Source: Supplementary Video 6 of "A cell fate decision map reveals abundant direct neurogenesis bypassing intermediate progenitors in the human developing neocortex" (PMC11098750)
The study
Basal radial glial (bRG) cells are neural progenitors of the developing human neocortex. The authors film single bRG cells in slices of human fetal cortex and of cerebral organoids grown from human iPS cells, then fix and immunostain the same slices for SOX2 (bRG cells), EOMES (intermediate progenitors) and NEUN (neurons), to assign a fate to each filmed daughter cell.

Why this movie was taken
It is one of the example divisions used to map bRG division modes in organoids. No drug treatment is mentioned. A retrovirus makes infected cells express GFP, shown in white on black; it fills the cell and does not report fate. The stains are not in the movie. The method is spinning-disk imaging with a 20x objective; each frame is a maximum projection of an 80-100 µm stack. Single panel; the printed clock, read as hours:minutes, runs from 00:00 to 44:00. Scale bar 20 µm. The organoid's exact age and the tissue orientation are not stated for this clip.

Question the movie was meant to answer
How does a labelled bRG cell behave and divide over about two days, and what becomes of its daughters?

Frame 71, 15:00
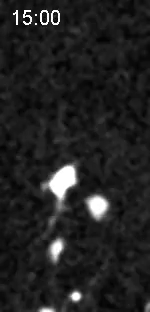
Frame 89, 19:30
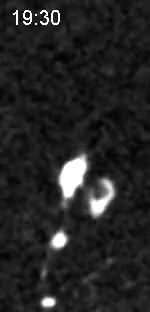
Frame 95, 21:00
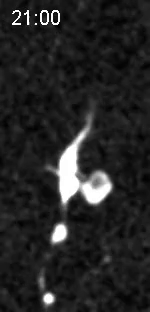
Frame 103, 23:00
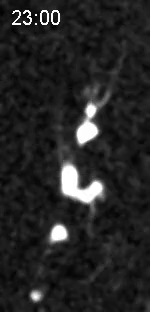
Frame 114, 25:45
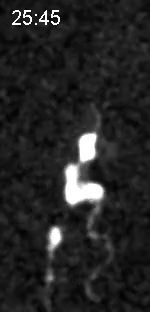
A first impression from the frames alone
A progenitor-like cell curls into a near-closed ring around a cell-sized dark space, then reopens. The frames show the neighbour become concave, grow an arm around a round dark space (18:45-20:00), look ring-like at 21:00-21:15, and open into a hook by 22:30. The space is very roughly 10 µm across, close to the size of a soma or nucleus. A bRG-like cell that later jumps and divides would not be expected to hold this shape. My readings (inference) are transient wrapping of an unlabelled cell or dying cell, a large vacuole, or bending around an obstacle. Reopening without visible damage argues against a permanent vacuole. Its overlap in time with the adjacent mitosis may be coincidence.

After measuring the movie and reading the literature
A brain stem cell briefly becomes ring-shaped
In one movie of a human brain organoid, one labelled stem cell slowly curls over about four hours into a ring that looks closed for about an hour in the flattened image, around a paler space 6-9 µm wide, then opens and divides about 14 hours later; what fills the space is unknown.

Untested first: no z-planes, object dye or death marker exist in these data, so wrapping, uptake and release cannot be shown. What is shown is a shape change in one cell, once.

The cell is not a bystander. Extended Data Fig. 2b marks it as a bRG mother and scores its later daughters as SOX2+ bRG cells. Its soma is solid until about 16:15. A notch appears, an arm grows round one side from 18:00, and the outline is ring-like from 20:00 to 21:15. It fills or fades, and is an open hook by 22:15-22:30. A hole finder reports closure in 4 of 20 frames, 91 and 94-96, and in 0 of 55 frames of the same soma without the ring, though only 25 of those are unsaturated. The rim is complete in all directions in three frames. The inner space is 6-9 µm.

The space is paler than the rim but not dark. Its core is 0.30 of the rim in two frames and 0.54-0.59 in four. Blur of an empty hole could give 0.36 at 7 µm or 0.51 at 6 µm. The signal therefore does not prove a sheet over a ball.

No other opened movie repeats the event (0 of 5). Three of five show looser relatives. In Video 7 a daughter's process becomes a balloon about 12 µm inside that gets smaller, unevenly, and persists; that daughter appears to be scored as a neuron. In Video 8 a small hollow body rides on a process, mostly by eye. In Video 14 a holed cell later fragments, which suggests vacuoles. None was seen in sampled frames of Videos 11 and 16.

Cup-like wrapping of an unlabelled cell or corpse leads at about 45%. Bending round an obstacle, closed by projection, is close at about 35%: the cell showed a gap at 11:45-12:30, cells surround another gap later, and 4-5 µm slices at 0.45 NA cannot prove closure. A vacuole is less likely because the space starts as an open notch and the cell survives to divide at about 35:45. Nuclear exclusion fails the same-cell control. A link to the neighbouring mitosis rests on one case.

The paper prints the ring at 21:00; I found no comment on it. Zebrafish Müller glia form phagocytic cups around dying cells. If wrapping is right, a dividing human bRG cell doing so would be a new case of that known kind.

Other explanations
1. Passive bending around an obstacle, or arms at different depths joined by projection: about 35%. For: the same cell looked like two lumps with a gap at 11:45-12:30; labelled cells later surround a larger gap. Against: complete rim in three frames, but projection could produce that too.
2. Vacuole or macropinosome: about 13%. For: a Video 14 cell carries holes for hours and it and its bright neighbour then fragment. Against: the space begins as an open notch and the cell survives to divide at about 35:45.
3. GFP excluded from the nucleus: about 3%. Against: no hole in 55 control frames, of which 25 are unsaturated.
4. Compression, drift or saturation artefact: about 4%. Against: smooth change across many frames. Rim is near saturation at 91 and 93 (median 230-240) but lower at 92, 94-96 (159-221).
5. Cause by the adjacent mitosis is not a separate shape explanation and is untested: one case, and the notch starts about 3 h before the mother is round.

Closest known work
PMC10820749 (opened, passages): zebrafish Müller glia extend processes around labelled dying cells, form phagocytic cups and often pass the corpse to microglia. Same: a radial-type glial cell making a transient cup-like shape about a cell-sized space. Differs: fish retina, Müller glia, labelled dying target, cup forming within tens of minutes. What is left as new, if wrapping is right: a human bRG cell scored as a progenitor doing this while still able to divide.
Seen as abstracts only: PMC8085119 (mouse blastomeres clear apoptotic neighbours); PMC9205596 (Drosophila cyst cells eliminate live progenitors); PMC7467727 (mTOR and actin control oRG shape, no cups in the abstract).
Searches for engulfment by human radial glia or organoid progenitors found no direct match; they cover titles and abstracts of open papers only.

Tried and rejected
Nuclear exclusion. Single-frame glitch. Video 7 being the same field. Loose automatic ring searches locked onto background and were discarded (parts of). Hole finder on Video 8 failed in 14 of 16 sampled frames, one hit being background. The claim that core signal proves a thin sheet is withdrawn, because blur could give it. The 1.7-fold footprint rise is withdrawn as evidence of spreading, because the ROI includes the mother's edge. 'About 10 µm' corrected to 6-9 µm.

